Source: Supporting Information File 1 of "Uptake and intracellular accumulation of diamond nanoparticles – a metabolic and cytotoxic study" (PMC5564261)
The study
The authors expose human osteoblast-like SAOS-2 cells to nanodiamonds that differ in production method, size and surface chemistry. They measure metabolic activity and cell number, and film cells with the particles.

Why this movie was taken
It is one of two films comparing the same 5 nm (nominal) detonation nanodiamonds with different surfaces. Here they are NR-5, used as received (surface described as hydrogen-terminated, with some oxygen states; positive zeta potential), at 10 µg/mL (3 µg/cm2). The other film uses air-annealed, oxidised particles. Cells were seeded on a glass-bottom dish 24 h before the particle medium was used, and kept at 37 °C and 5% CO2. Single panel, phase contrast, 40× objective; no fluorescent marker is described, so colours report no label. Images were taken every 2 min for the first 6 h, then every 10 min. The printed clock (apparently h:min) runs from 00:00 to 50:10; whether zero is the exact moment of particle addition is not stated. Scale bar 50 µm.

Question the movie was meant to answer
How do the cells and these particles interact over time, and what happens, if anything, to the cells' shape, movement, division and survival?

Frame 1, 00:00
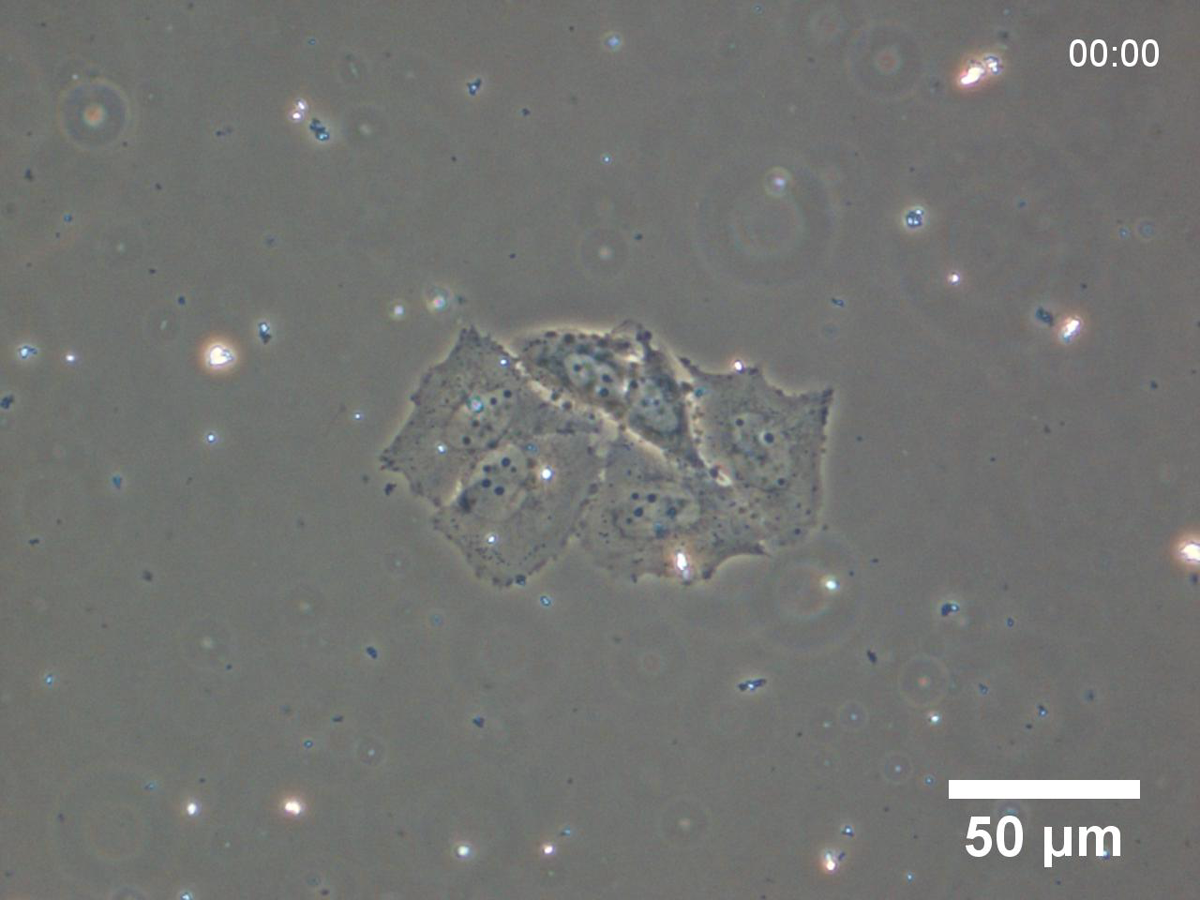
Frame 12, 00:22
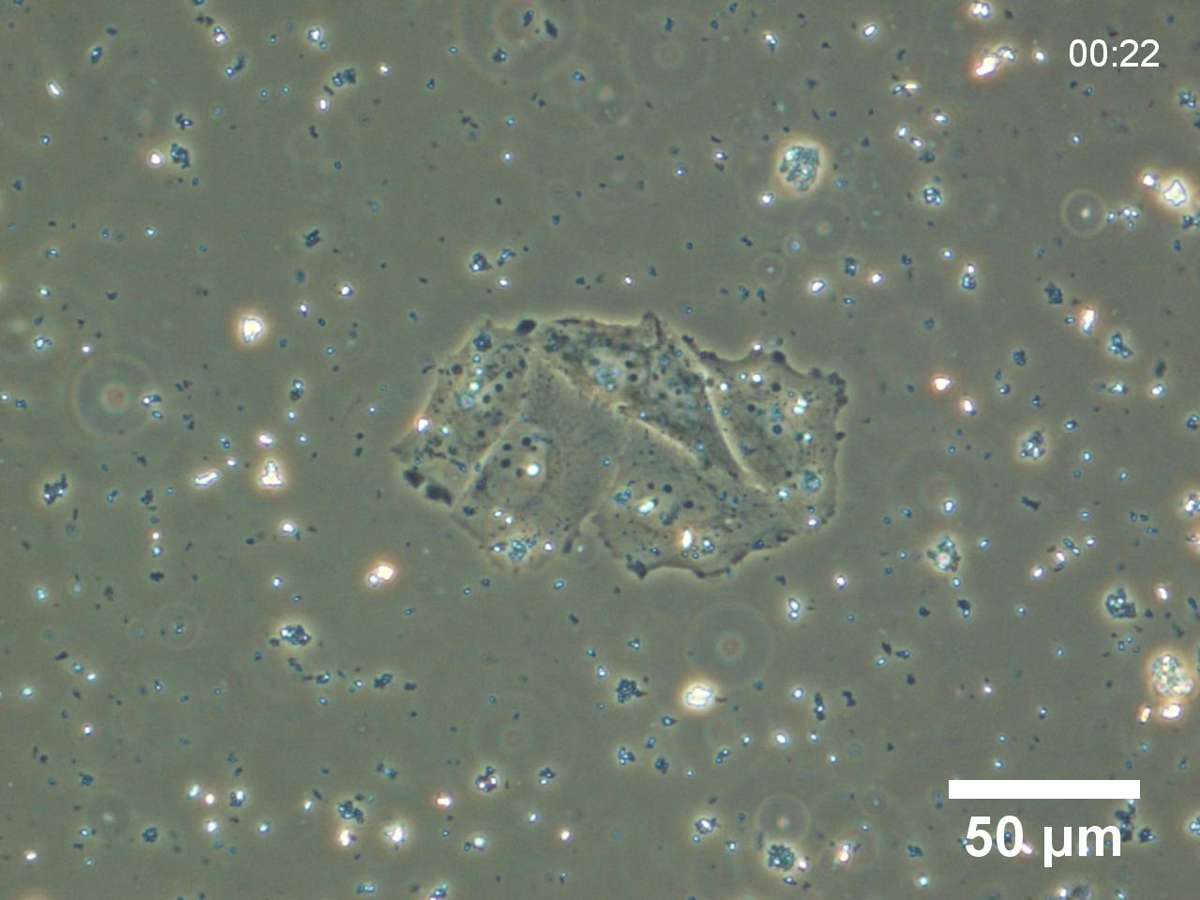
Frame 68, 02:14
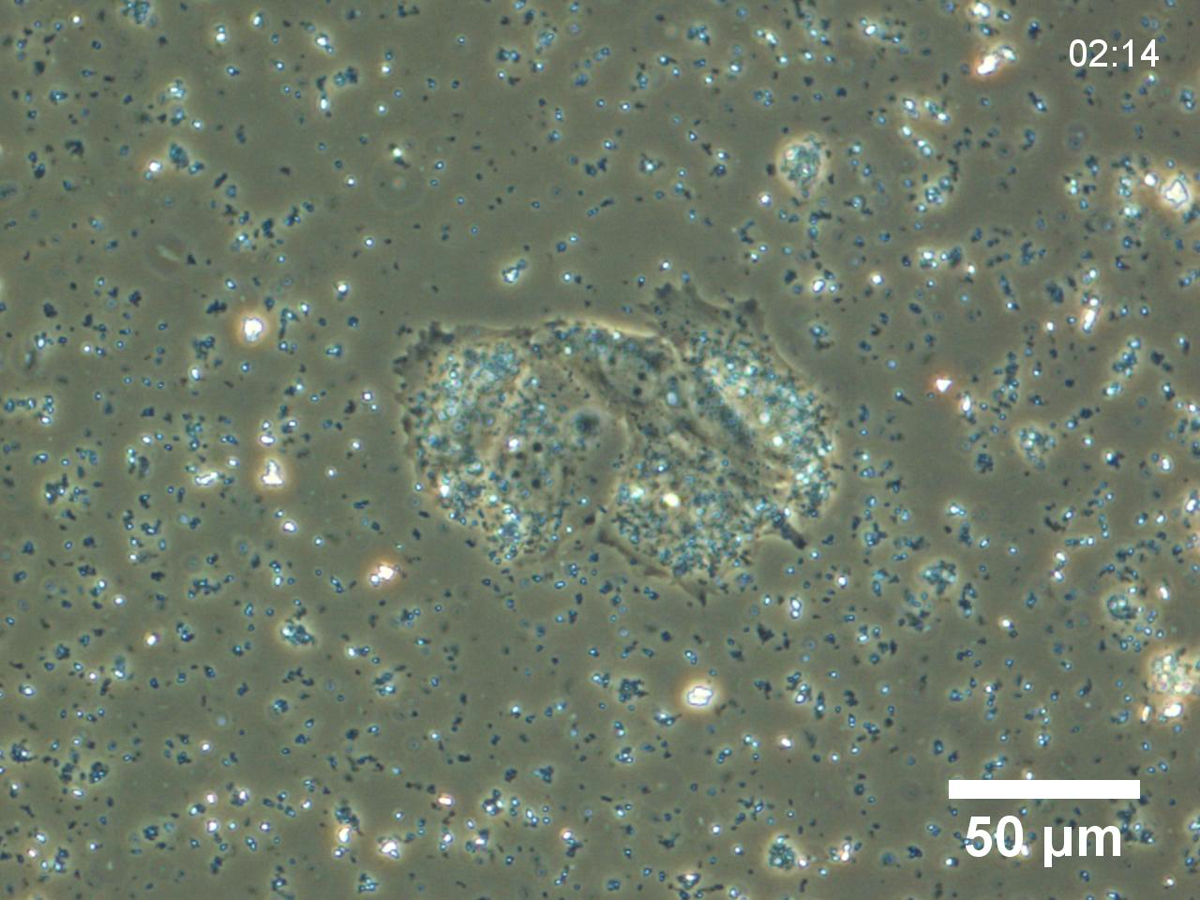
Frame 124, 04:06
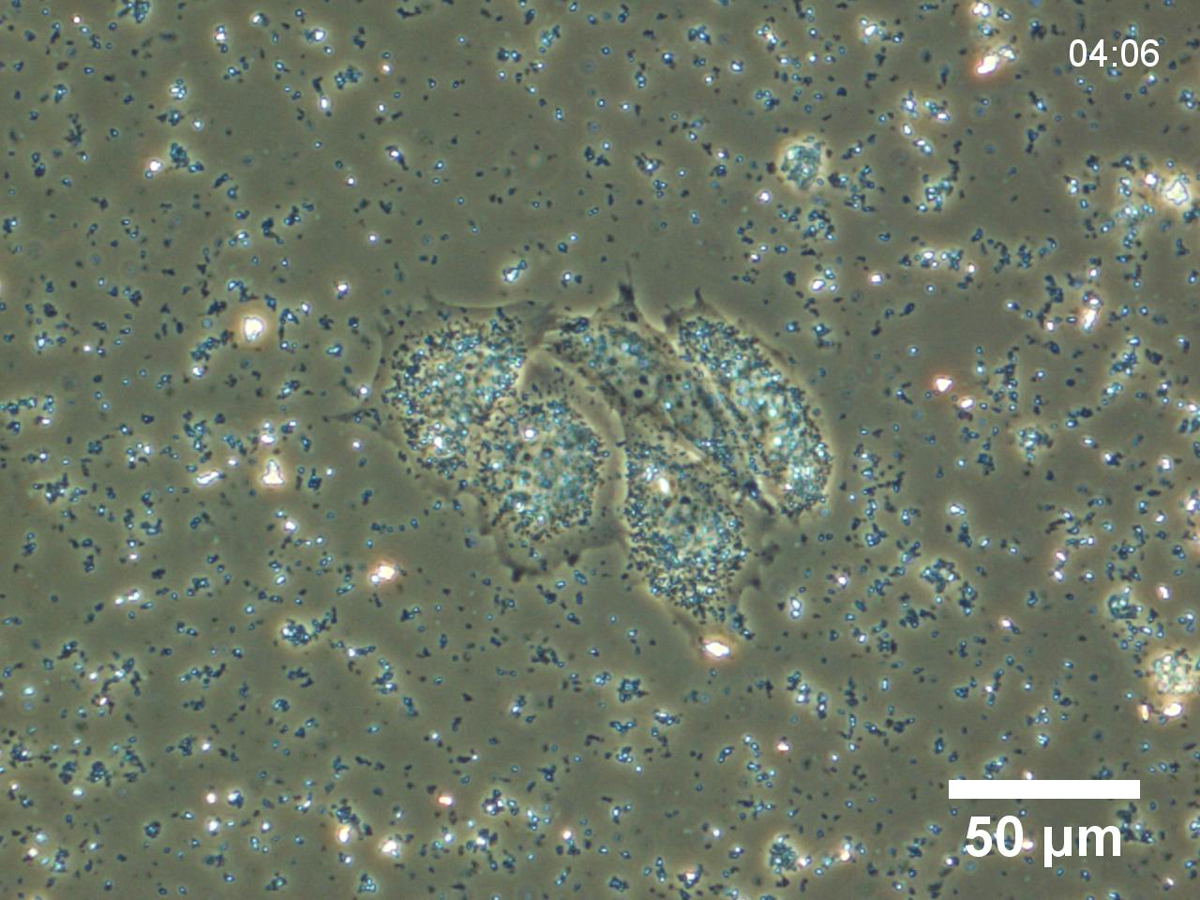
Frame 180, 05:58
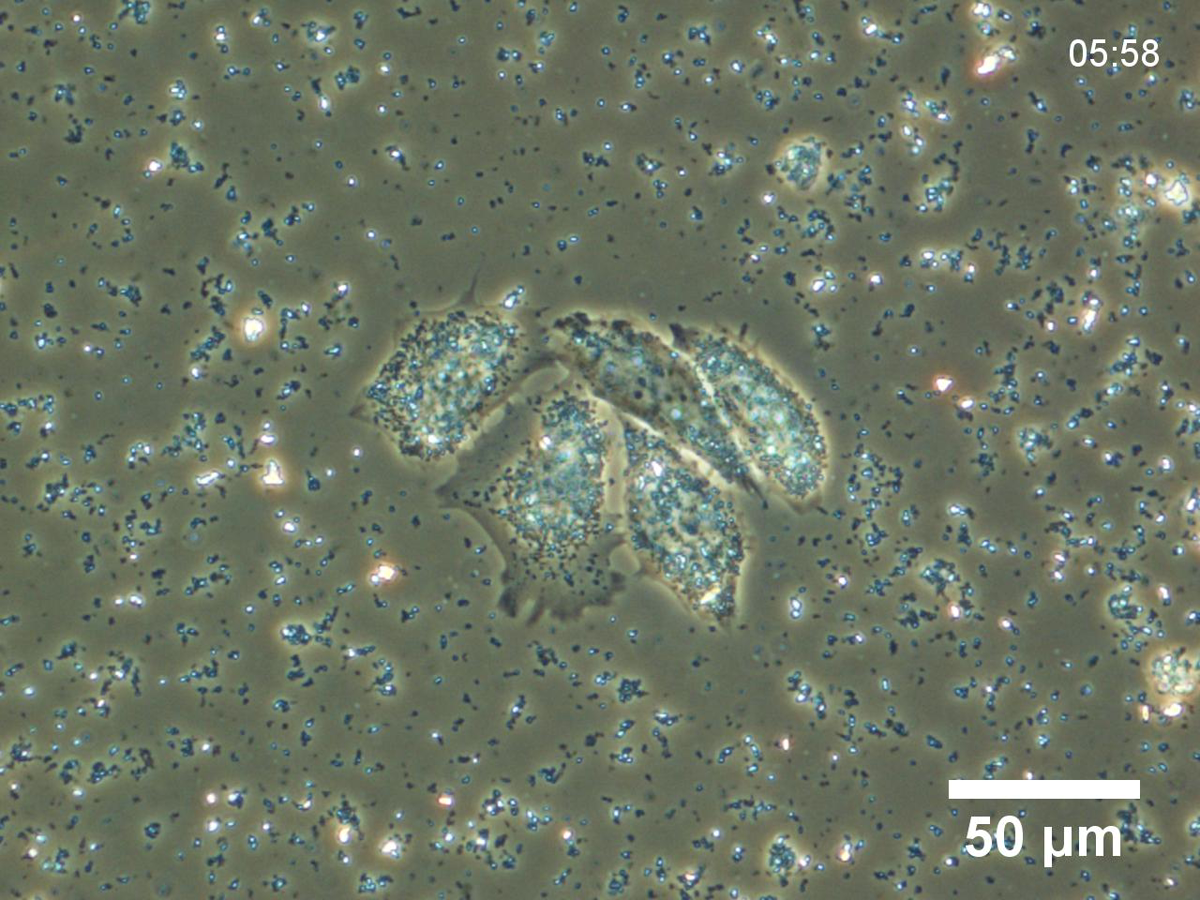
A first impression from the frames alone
A clump jumps to the cell while still about 10 µm ahead of the visible tip. Seen: the process grows from about 02:32, its dark tip is still roughly 10 µm short at 03:48, and the clump stays still until about 04:00. It then turns, creeps, and moves about 10 µm between two frames (04:04-04:06), while neighbouring clumps stay put. The left-hand cell's capture at 05:46 also starts abruptly. Known: filopodia and ruffles can bind particles and pull them inward, and phagokinetic-track assays show cells clearing particles from glass. Inference: a protrusion too thin for this contrast bound the clump, tension built up, and the clump came off the glass with elastic recoil. The long-range hold-then-jump is the unexplained part. It would mean peeling from glass, not endocytosis, limits harvesting.

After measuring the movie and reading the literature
Cells yank stuck diamond clumps off the glass
In one film, a clump of nanodiamonds stuck to the glass turned, crept and then moved 11 µm to a cell within two minutes, before the cell's visible tip had reached it; seven other long-still particles near the cells made similar smaller jumps, probably reeled in by protrusions too thin to see.

The cause cannot be tested in these files: there is no label, no inhibitor and only 2-min sampling. What follows separates what is seen from what is inferred.

Seen: a bright clump below one cell was fixed to within 0.06 µm for over 90 minutes. From 04:00 it crept and turned, then moved 11.1 µm between 04:04 and 04:06, landed at the cell's process and slowed to a stop, about 23 µm from its start. The field did not shift, frames were not duplicated, most neighbours stayed still, and a small particle close to the path did not move. The observation is real.

One correction: 10 µm is roughly the distance from tip to clump centre. The gap to the clump's edge was 6-8 µm, and 4.7 µm just before release; the halo hides the last 2-3 µm.

It is not a one-off in this film. One detector, applied near and far from cells, found 8 departures of long-still particles within 20 µm of cells (5,091 site-frames) and none farther away (16,887). All 7 paired jumps go to a cell, 6 by measured direction and 1 by eye. All 4 tracked captures then continued inward, mostly at about 0.5 µm/min. Against this, two far clumps did hop 4.3 and 2.8 µm with no process nearby, and the detector missed them. A hop alone therefore proves no tether, and the counts are a contrast rather than a rate.

In one of the 8, a process visibly touched the particles first; in another, a brief spike rose just below the clump. Six showed a gap, measured in only one.

Inferred: thin protrusions bind, pull and reel in. Elastic recoil is not needed, since 5.5 µm/min as a minimum mean is only just above the quoted range for retrograde flow, and macrophage filopodia retract within about two minutes. Whether peeling limits harvesting is untested.

The oxidised-particle film gave no event, but only about 0.24 would be expected there, so surface chemistry cannot be credited.

The source paper says that cells collect aggregates from their surroundings; the figures opened plot viability or show other particles. Nearest is a macrophage study in which filopodia alone could not pull bound bacteria off and a lamellipodium underneath was needed. What remains new is small: release from glass beyond the visible edge of these cells, with no lamella seen beneath.

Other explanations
1. Spontaneous detachment or rocking of a loose clump: about 10%. FOR: two far hops, 4.3 and 2.8 µm, after long holds. AGAINST: near-cell departures are more frequent per site-frame (8/5,091 against 2 known/16,887), go to cells and continue inward.
2. Fluid flow or stage shift: under 2%. AGAINST: still neighbours and no drift.
3. A protrusion that reached out and back between frames: about 30%, a sub-case of the best explanation. FOR: the spike at 173-174 lasts about two frames. AGAINST for the main clump: creep and turning span 04:00-04:04 while the visible tip is 4.7-8 µm away.
4. A lamella already under the clump, hidden by the halo: about 8%. AGAINST: no process edge is seen between tip and halo. It cannot be excluded within the last 2-3 µm.

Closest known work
PMC3791455 (passages read), nearest: macrophages and surface-bound E. coli. Same: a protrusion holds an object stuck to a surface before lift-off. Differs: filopodial contact alone never displaced the bacteria, a lamellipodium underneath was needed, and no inward pull was seen. Its text also cites earlier reports of fibroblast and macrophage filopodia pulling targets to the cell body.
PMC2518865 (passages read): HPV particles move inward on HeLa protrusions at 2.2 µm/min. Same: slow inward transport. Differs: nanometre particles already bound to the cell, no detachment from glass.
PMC5398735 (one passage read): Shigella captured by filopodia that retract to epithelial cell bodies. Same: remote capture. Differs: bacteria, not particles held on glass.
PMC5299216 (abstract opening only): beads moving inward on fibroblast lamellipodia.
LEFT AS NEW: release from glass of particles several µm beyond the visible edge of an osteoblast-like cell, with no lamella seen beneath. The PNAS 'phagocytic tentacles' paper could not be opened, so prior reports of such pulling were not compared directly.

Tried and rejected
Splice, clock gap or stage jump at frame 124 and bulk flow: rejected. Earlier detectors gave mis-links inside cells and threshold flicker, so they are not used for the count. The near/far detector has limits: the mask includes some particle heaps, which inflates near exposure; it missed two far hops; it failed to pair the main landing. The 8 against 0 is therefore a contrast, not a rate. A jittery capture at (599,767), frames 80-84, was excluded because it was loose beforehand. A slower capture of a dark aggregate at (634,764) came with a process close beside it.

